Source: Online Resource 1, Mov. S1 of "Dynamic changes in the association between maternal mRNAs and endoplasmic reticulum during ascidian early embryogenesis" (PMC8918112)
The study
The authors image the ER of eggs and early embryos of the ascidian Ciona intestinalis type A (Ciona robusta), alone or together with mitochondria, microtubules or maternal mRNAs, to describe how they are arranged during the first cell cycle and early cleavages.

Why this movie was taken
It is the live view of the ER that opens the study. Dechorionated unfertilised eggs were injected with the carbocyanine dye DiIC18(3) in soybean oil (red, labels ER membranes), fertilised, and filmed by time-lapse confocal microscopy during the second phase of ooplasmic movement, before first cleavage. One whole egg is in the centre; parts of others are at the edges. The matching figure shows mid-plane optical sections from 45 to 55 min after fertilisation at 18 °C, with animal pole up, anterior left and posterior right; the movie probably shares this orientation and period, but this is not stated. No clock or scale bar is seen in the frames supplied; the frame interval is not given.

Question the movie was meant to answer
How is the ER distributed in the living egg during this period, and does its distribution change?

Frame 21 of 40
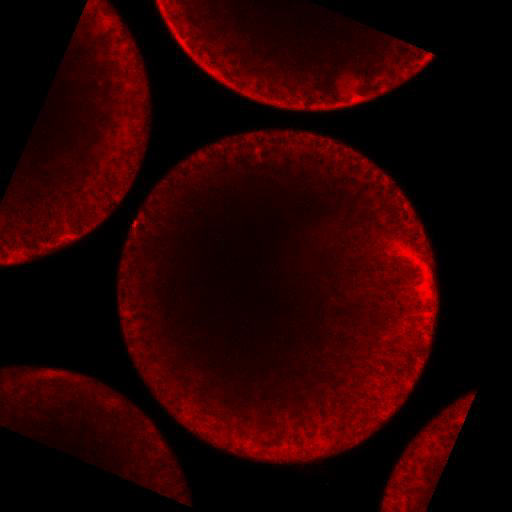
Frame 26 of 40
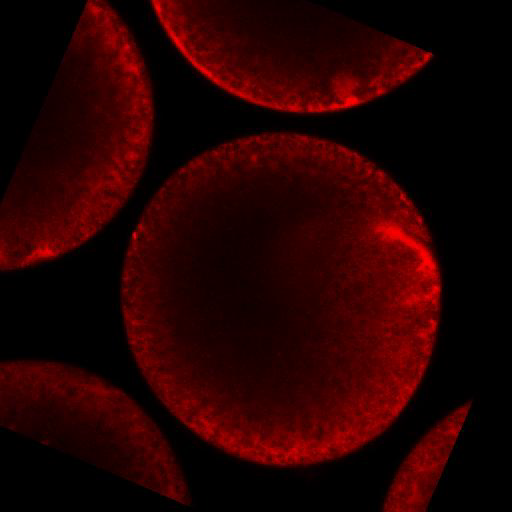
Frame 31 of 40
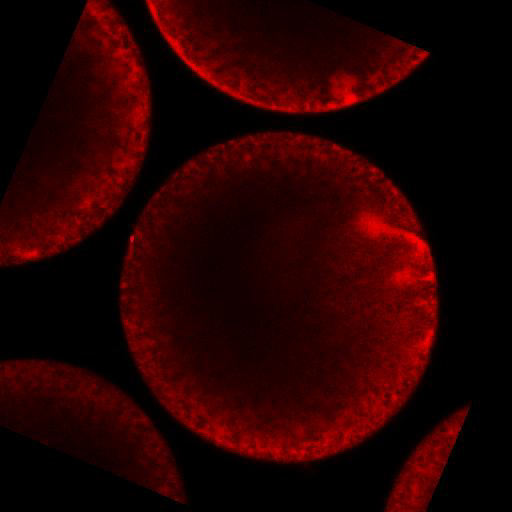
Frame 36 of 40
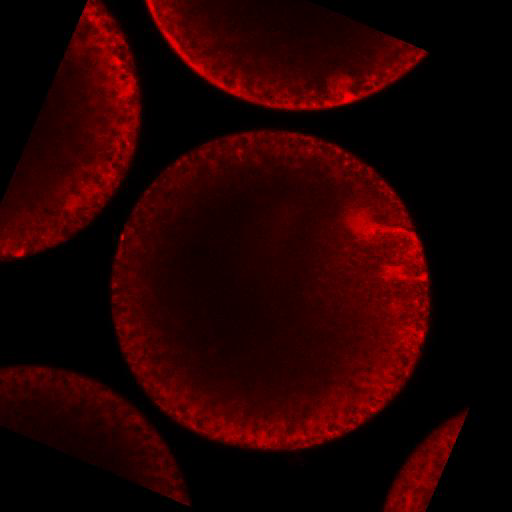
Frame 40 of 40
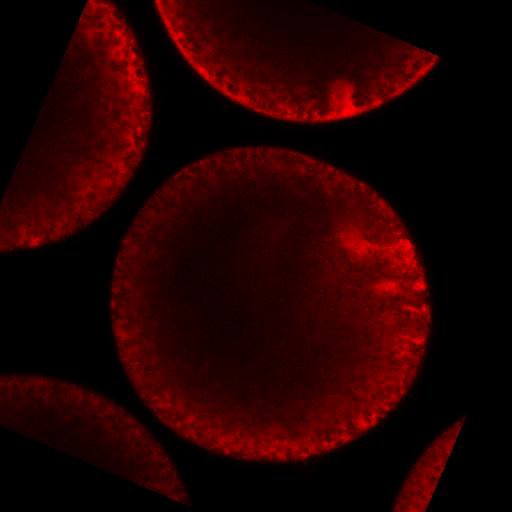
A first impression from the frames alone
Dense posterior ER resolves into separate inner masses, each with a thin link to the cortex. Seen: the continuous crescent becomes a large inner knob on a narrow cortical stalk. A second compact inner mass with its own thin link forms vegetal to it by frames 28-31. A fainter third spot appears around frames 33-36, and short inward strands lie further vegetal by frame 40. ER-poor cytoplasm separates them. Inference: discrete microtubule bundles may pull portions of the network inward while cortical anchors hold the outer ends, or the ER sheet may buckle or split as it is compacted. The background asks only about distribution and does not predict spaced, stalked masses. A single folded sheet cut by one optical plane could look the same.

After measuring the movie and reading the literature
Egg's dense membrane layer folds inward at rear
In one filmed sea squirt egg, just before its first division, the dense layer of internal membrane at the rear forms two clear inward masses and several short strands; the source paper already shows this egg and describes such structures as folds of one flattened layer.

As a fertilised Ciona egg prepares for its first division, a dense ER layer slides from the vegetal pole to the future posterior. The first reader noticed that late in this movie the layer looks less like one crescent than like stalked inner masses, and suggested pulling by microtubule bundles, or buckling. What would decide this, a 3D view of these late frames with labelled microtubules, does not exist among the paper's movies. Continuity and cause are therefore untested.

The pattern itself is real in this one egg. A knob and a second mass exceed control arcs of the same egg in 13 of 13 late frames, and the troughs between them reach local background. The third spot does so in only 7 of 13 and is not secure. Two details need correcting. The strands do not first appear at frame 26: two of four can be followed back to frame 18, moving with the crescent. And the second mass's link, though above control in every frame, fades almost to it by frames 38-40. Saturation and repeated frames do not explain the pattern; some change of optical plane remains possible.

The simplest reading is one layer, folded. The paper's second movie shows two or three bands running left to right beside the posterior edge, and a mid-plane slice through such folds would give spaced strands. But that movie ends before the late masses. One of four neighbouring eggs makes a similar knob, by eye only. Fixed eggs show one ER-rich region or a broad band, not a row of stalked masses, under a different stain.

Pulling by separate bundles is not supported: the known cortical bundles run along the mid-plane arc, not inward. Those bundles shorten between 45 and 50 min, which could fold the layer, but this is inference and the measurements are mixed: the second to fourth strands draw together while the first two move apart, and crescent length shows no steady shortening. Actin may matter too, since cytochalasin-treated eggs keep a thin ER layer on the cortex.

The source paper already reports the finding. It says several portions, including the leading tip, intruded into deeper cytoplasm, shows the same egg in Fig. 1a, and interprets the structure as a parallel fold of flattened, relatively continuous ER. Its supplement describes the border peeling from the cortex. Buckling of myoplasm is known in the first phase. Left over are the strands' earlier origin, spacing and uneven convergence: modest additions from a single egg.

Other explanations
1. Discrete microtubule bundles pulling separate ER portions inward (about 20% as a contributor, 10% as the sole cause). For: the knob moves deeper, and the authors' group says intrusion follows the sperm aster. Against: CAMP bundles run along the cortex, not inward, and no strong aster-CAMP link was seen at 45 min. Microtubules were not imaged here, so untested.
2. Actin-dependent movement or anchoring (about 25% as a contributor). For: in cytochalasin-treated eggs fixed at 45 min the dense ER stays thin against the cortex. Against: the treatment may act earlier, and it does not test the late strands.
3. Truly separate masses in 3D (about 20%). For: troughs at local background and a fading second link. Against: the link stays above control in 13 of 13 frames; one plane cannot decide.
4. Rotation or focus shift revealing structure already there (about 20% as a contributor). For: drift and outline changes. Against: smooth tracks over more than 20 frames for two strands.
5. Compression or display artefact (less than 3% for the two masses; possible for the third spot, 7 of 13 frames).

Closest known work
Nearest: PMC8918112 (source, opened): same egg, same intruding portions, same fold interpretation. What is left: the strands' earlier origin, their spacing, uneven convergence and the fading second link, all from one egg.
PMC8884010 (opened, passages): same group; dense ER thickens and intrudes following the sperm aster, and stays thin at the cortex after cytochalasin. Differs: fixed eggs, no multiple strands in the passages read.
PMC11520962 (opened, passages): CAMP bundles parallel to the mid-plane arc shorten from 45 to 50 min with myoplasm movement. Differs: no ER stain.
PMC10866705 (opened, passages): myoplasm compresses, buckles in several places and resolves into one buckle. Differs: first phase, vegetal pole, actin-driven.
PMC5640700 (opened, passages): thick cortical ER protruding into the cytoplasm, with finger-like projections, at the CAB. Differs: cleavage stages.
Speksnijder et al. 1993 and Prodon et al. 2005, which the source calls consistent with its observation, were not read.

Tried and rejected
Crescent length over time: threshold measure gave 21-58 degrees with no stable trend, which does not support compaction. Top egg's knob: the band measure picked up edge signal, so the repeat is by eye only. Constant 15 s frame interval: frames 1, 10, 30 and 40 fit the figure labels, the 52:00 panel does not, so no rates are given. Uniform strand convergence: rejected, the first pair moves apart. Third spot as a definite mass: rejected, 7 of 13 frames. My earlier control ceiling of 22 was too low; over 13 frames it is 33.9. Searches for ER-sheet buckling and for earlier Phallusia ER work brought nothing closer.

